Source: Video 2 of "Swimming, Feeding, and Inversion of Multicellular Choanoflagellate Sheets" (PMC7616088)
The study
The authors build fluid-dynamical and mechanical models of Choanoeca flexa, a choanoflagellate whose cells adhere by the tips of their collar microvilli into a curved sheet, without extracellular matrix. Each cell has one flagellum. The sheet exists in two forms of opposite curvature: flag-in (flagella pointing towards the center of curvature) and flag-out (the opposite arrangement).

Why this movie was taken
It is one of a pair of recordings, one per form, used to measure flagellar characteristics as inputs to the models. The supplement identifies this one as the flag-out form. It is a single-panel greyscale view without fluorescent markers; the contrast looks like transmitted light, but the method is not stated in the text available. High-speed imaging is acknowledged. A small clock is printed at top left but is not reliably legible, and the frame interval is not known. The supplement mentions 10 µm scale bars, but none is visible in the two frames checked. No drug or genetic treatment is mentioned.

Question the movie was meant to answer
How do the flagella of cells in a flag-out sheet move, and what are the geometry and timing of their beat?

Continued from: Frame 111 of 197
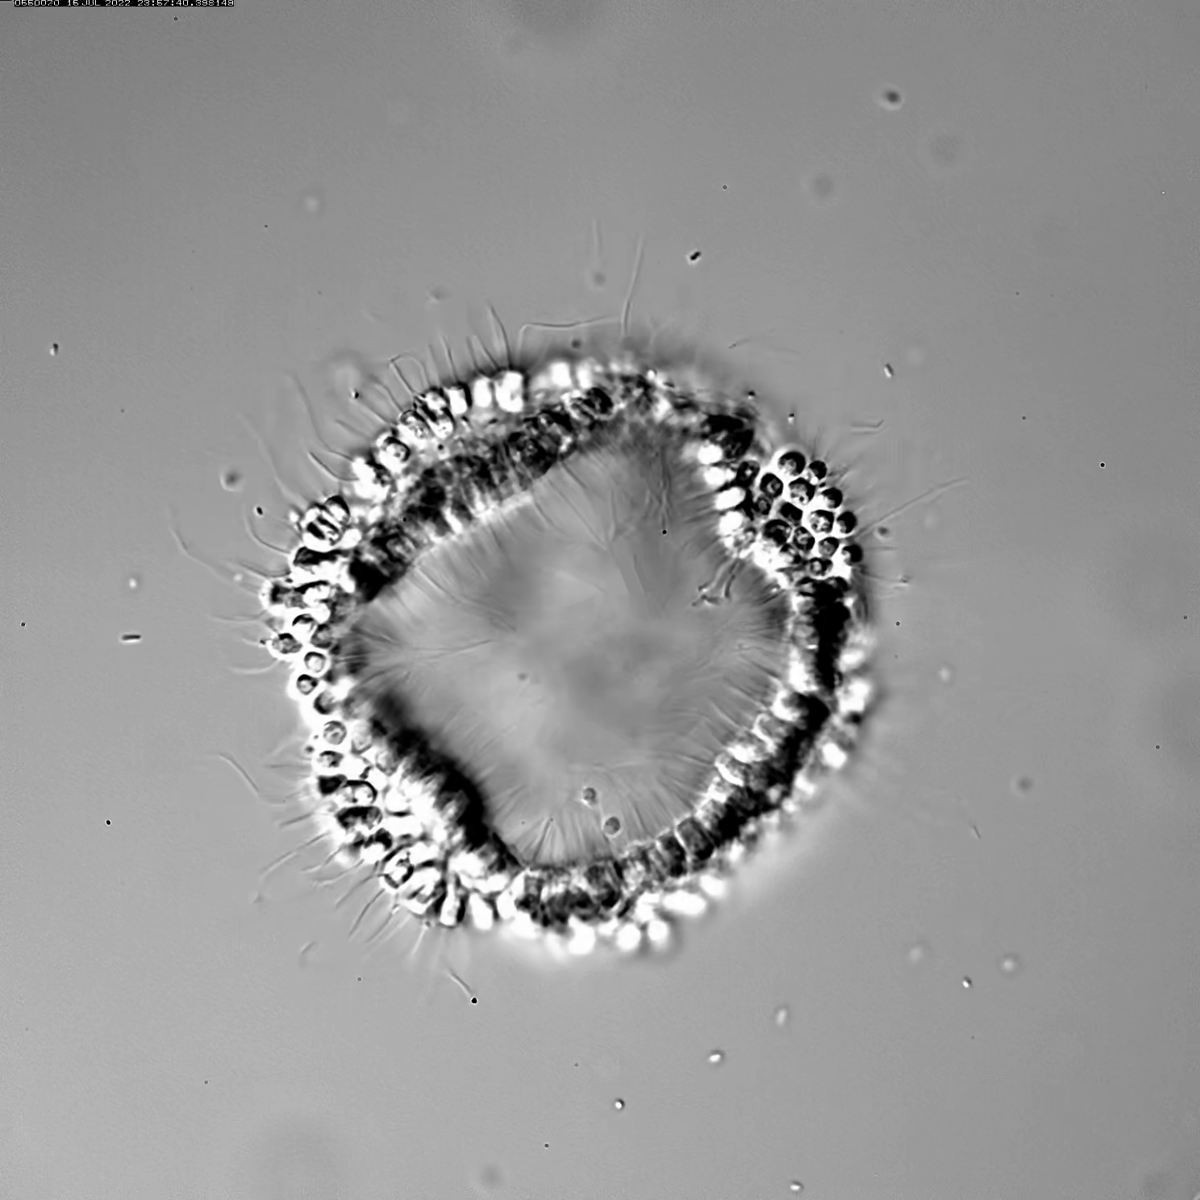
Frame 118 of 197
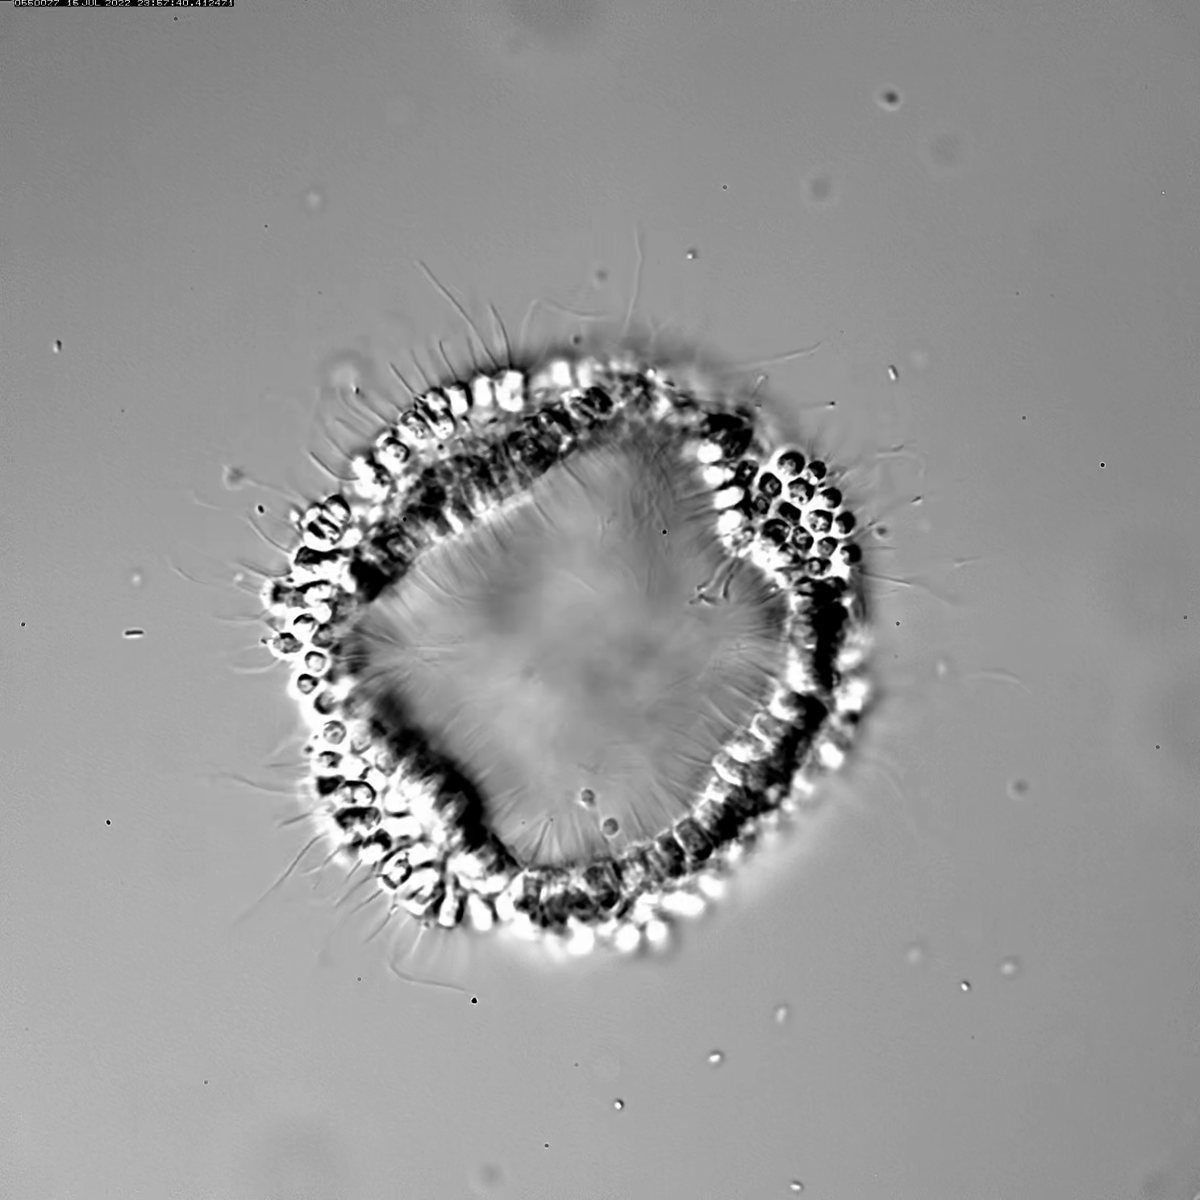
The flagellum that had lain along the upper rim begins to move again, over about 14 ms by the clock. A bend forms near its base and travels outward along it, raising the basal part into an arch while the outer length still trails over the sheet; it dims as it rises, probably leaving focus. It was therefore paused, not stalled, and its bend starts at the base, as in a normal base-to-tip flagellar wave. Nearby, a long flagellum extends outward in its own faster beat, and others straighten on the opposite lower flank or curve sideways below the colony, without a shared phase.

The inward-facing flagella that had just emerged recede. The long filaments below the upper wall vanish early, while those on the side opposite the end-on patch reshape and shorten; their waves have probably carried them out of focus. The tiny cavity body fades almost in place after its last shift, so it has probably moved in depth, a direction I could not judge before.

Particles opposite the patch creep inward, while those above the patch slip along the sheet with little inward progress. Cell contacts, curvature and the two particles at the collars hold.

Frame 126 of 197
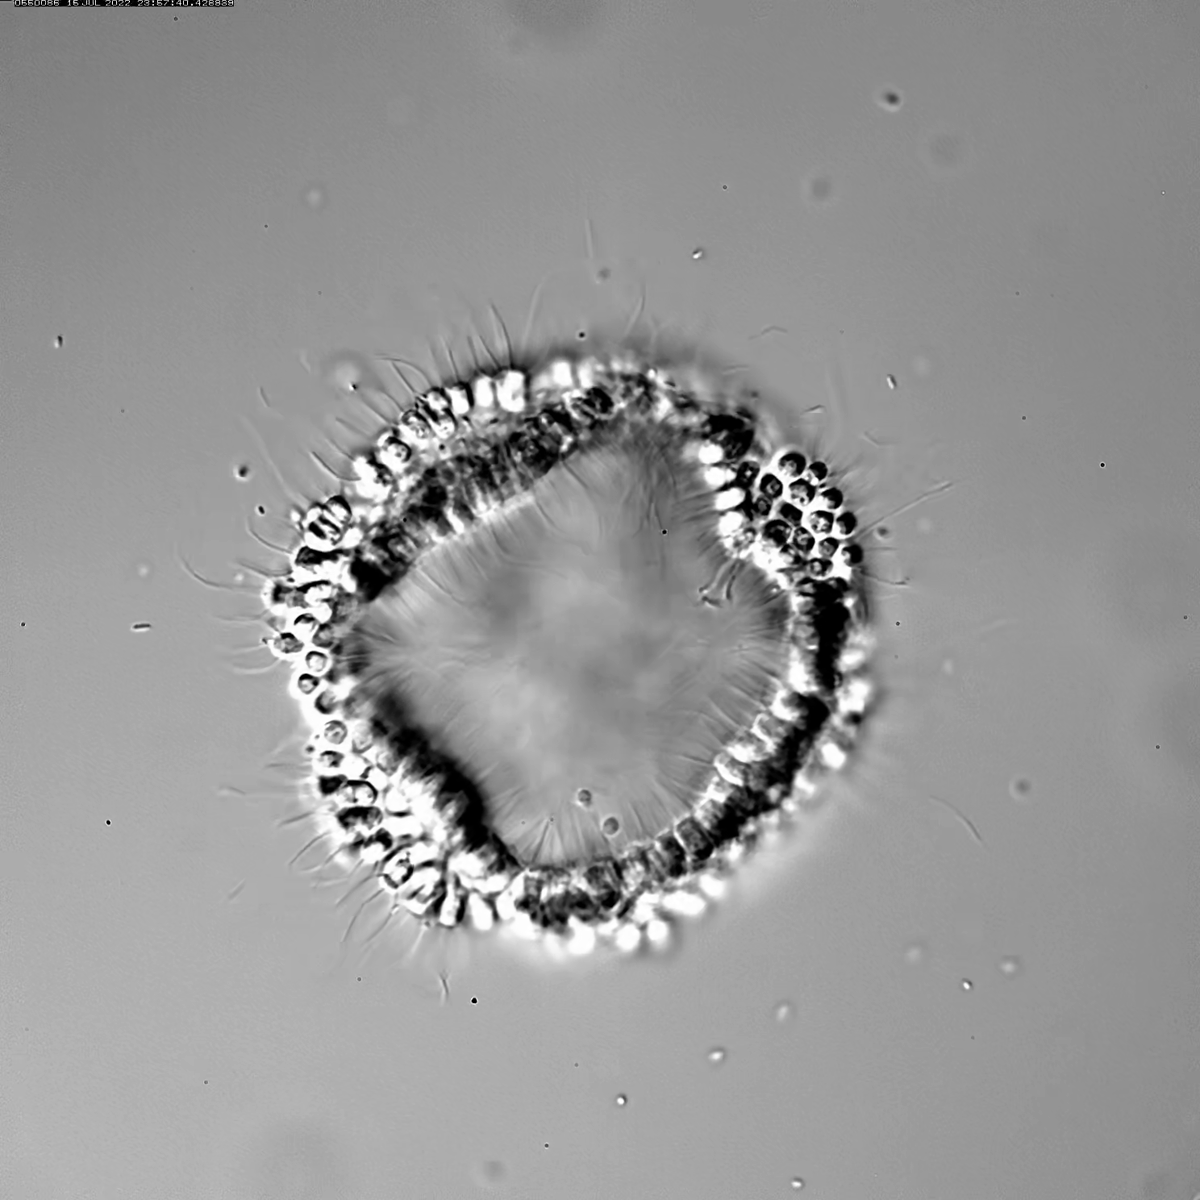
The paused rim flagellum completes its rise during this interval of about 16 ms by the clock and ends standing outward, faint and slightly out of focus. It beats, but with long rests between strokes, while its neighbours cycle continuously and out of step. Many of their waves probably leave the focal plane: distal lengths remain visible without their bases on the flanks opposite the patch and below it, and the long flagellum under the colony is reduced to a short trace. The long flagellum that pointed outward on the upper rim has moved to another phase, and one farther toward the opposite flank bends over. A nearly straight flagellum also projects from the patch.

In the cavity, the tiny body sharpens as a slanted streak midway, then fades again almost in place. This supports movement or tilting in depth, probably driven by nearby flagella, over steady transport.

Particles opposite the patch continue inward, including the rod-shaped one, while one above the colony slides sideways and those below barely move. Cell neighbours and curvature hold, so the microvillar contacts still bear these uncoordinated forces.

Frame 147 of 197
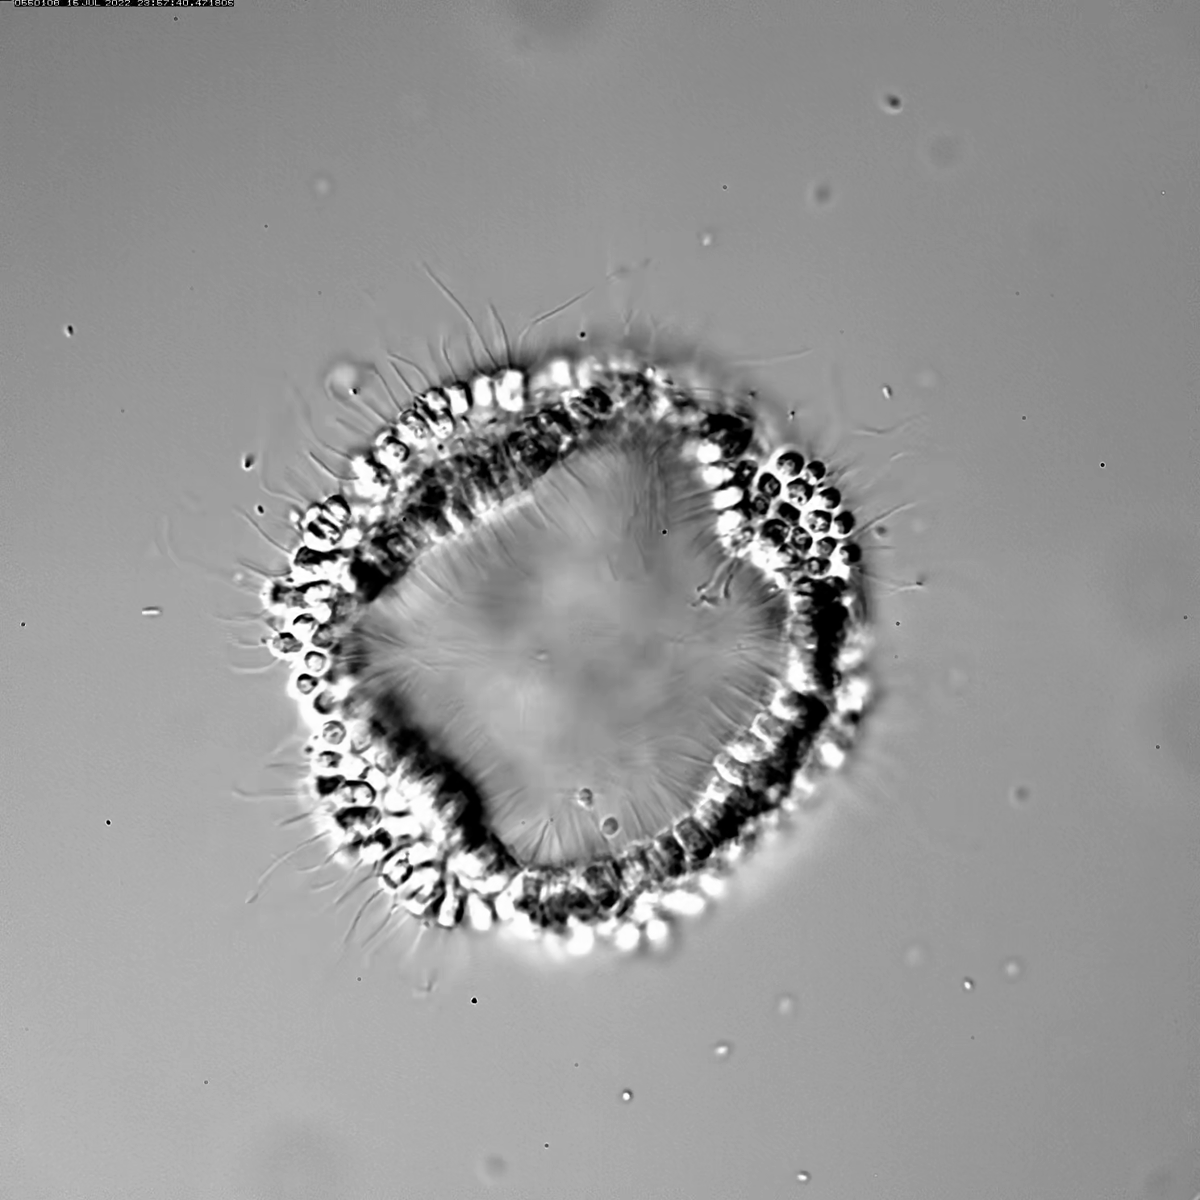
The outer flagella complete one to two beats in these 43 ms by the clock, so most end shapes are not one stroke. The slow rim flagellum is the exception and can be followed throughout: it stands outward, sends a curve along its length, then leans over again and ends slanting stiffly away from its base, much as it did before its earlier rest. A neighbour that keeps beating stands long and straight at the end after hooking over midway. Below the colony one flagellum shows only a short length, as on earlier beats. Neighbours remain out of step.

In the cavity, long inward filaments extend opposite the patch. The tiny body reappears, fades and returns about a cell width nearer the centre, still swinging to and fro as it goes, which supports movement beside active flagella.

Particles opposite the patch approach and slide toward the upper rim, whereas one above the rim moves away and one below the patch moves outward. Local inflow and outflow therefore coexist within a flow that runs around the colony. Curvature, cell contacts and the two collar-side particles hold.

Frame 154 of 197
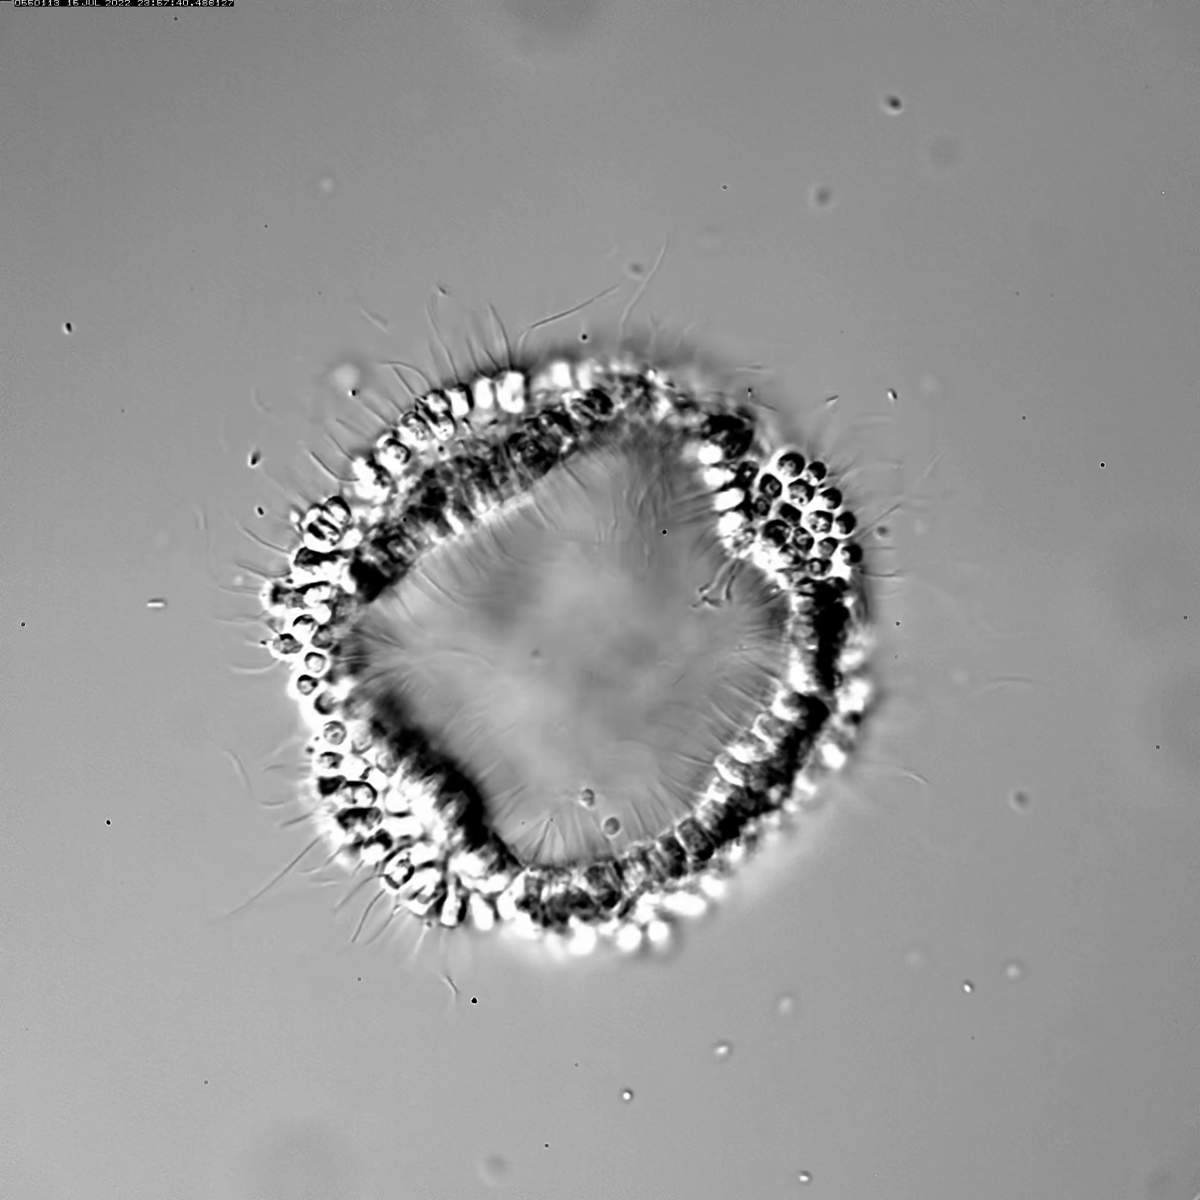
The outer flagella move on to new phases over about 14 ms by the clock. On the upper rim, the long straight flagellum has bent over near its tip into a hook, half a beat after standing straight, as a bend reaching its outer end would produce. Farther along, another reaches outward almost straight, while the slow one between them sinks a little closer to the sheet without oscillating, continuing its unhurried return toward rest. On the flank opposite the patch, low down, a curved flagellum has straightened and lengthened in view; below the colony, a short trace has become a longer curve. Distal lengths also appear below the patch without visible bases, as expected for waves crossing the focal plane.

Particles opposite the patch, including the rod-shaped one, still edge inward, while one above the colony drifts outward and along the rim, and those far below barely move, suggesting that pumping is weaker there. The cavity body rounds up with little travel, probably by tilting. Curvature and cell contacts hold.

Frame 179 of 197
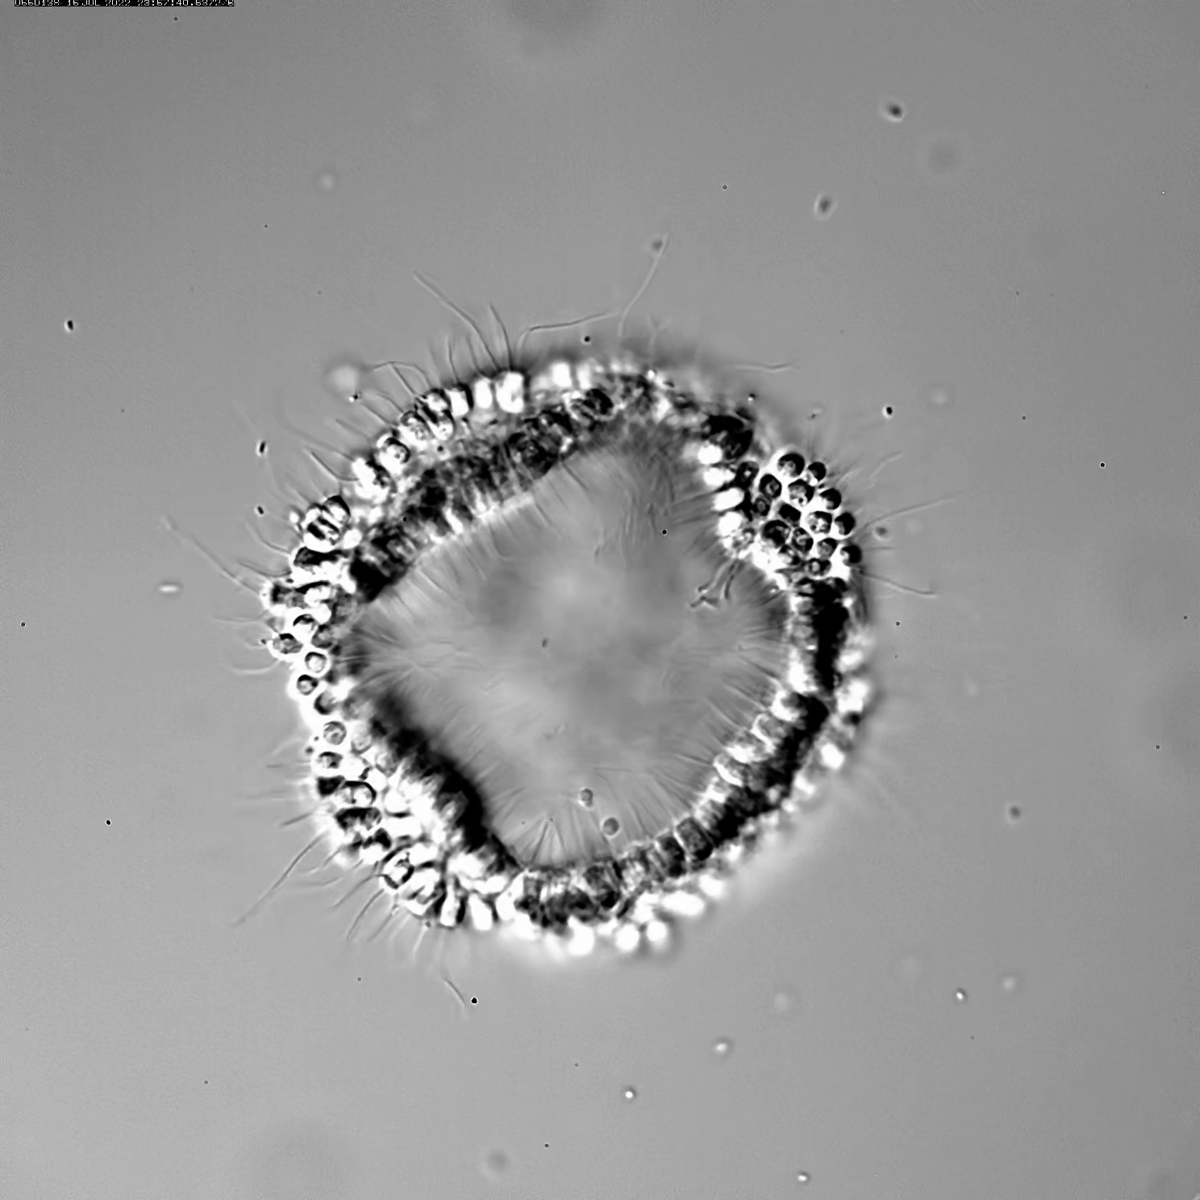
The outer flagella pass through one to two beats or more over about 50 ms by the clock, again out of step, so most of these are snapshots from different strokes. On the upper rim, the hooked flagellum has become nearly straight and slants outward at another phase of its beat, while the slow one has gradually dropped closer to the sheet and holds there, a stiff posture with no oscillation through the whole interval. A neighbour beyond it ends close to its earlier shape, perhaps by returning to the same phase. Long flagella now extend from the patch and the flank opposite it, while lengths below the patch leave focus.

The cavity body turns from slanted to nearly horizontal and traces a small loop lasting about 50 ms, ending less than a cell width away. A flagellum carrying it to and fro, recirculating water or a swimming bacterium could do this.

The rod-shaped particle keeps approaching. Above the patch one particle moves inward and another slides down past the sheet, and those below slide past as well, so inflow is mixed with flow around the colony. Curvature and cell contacts hold.

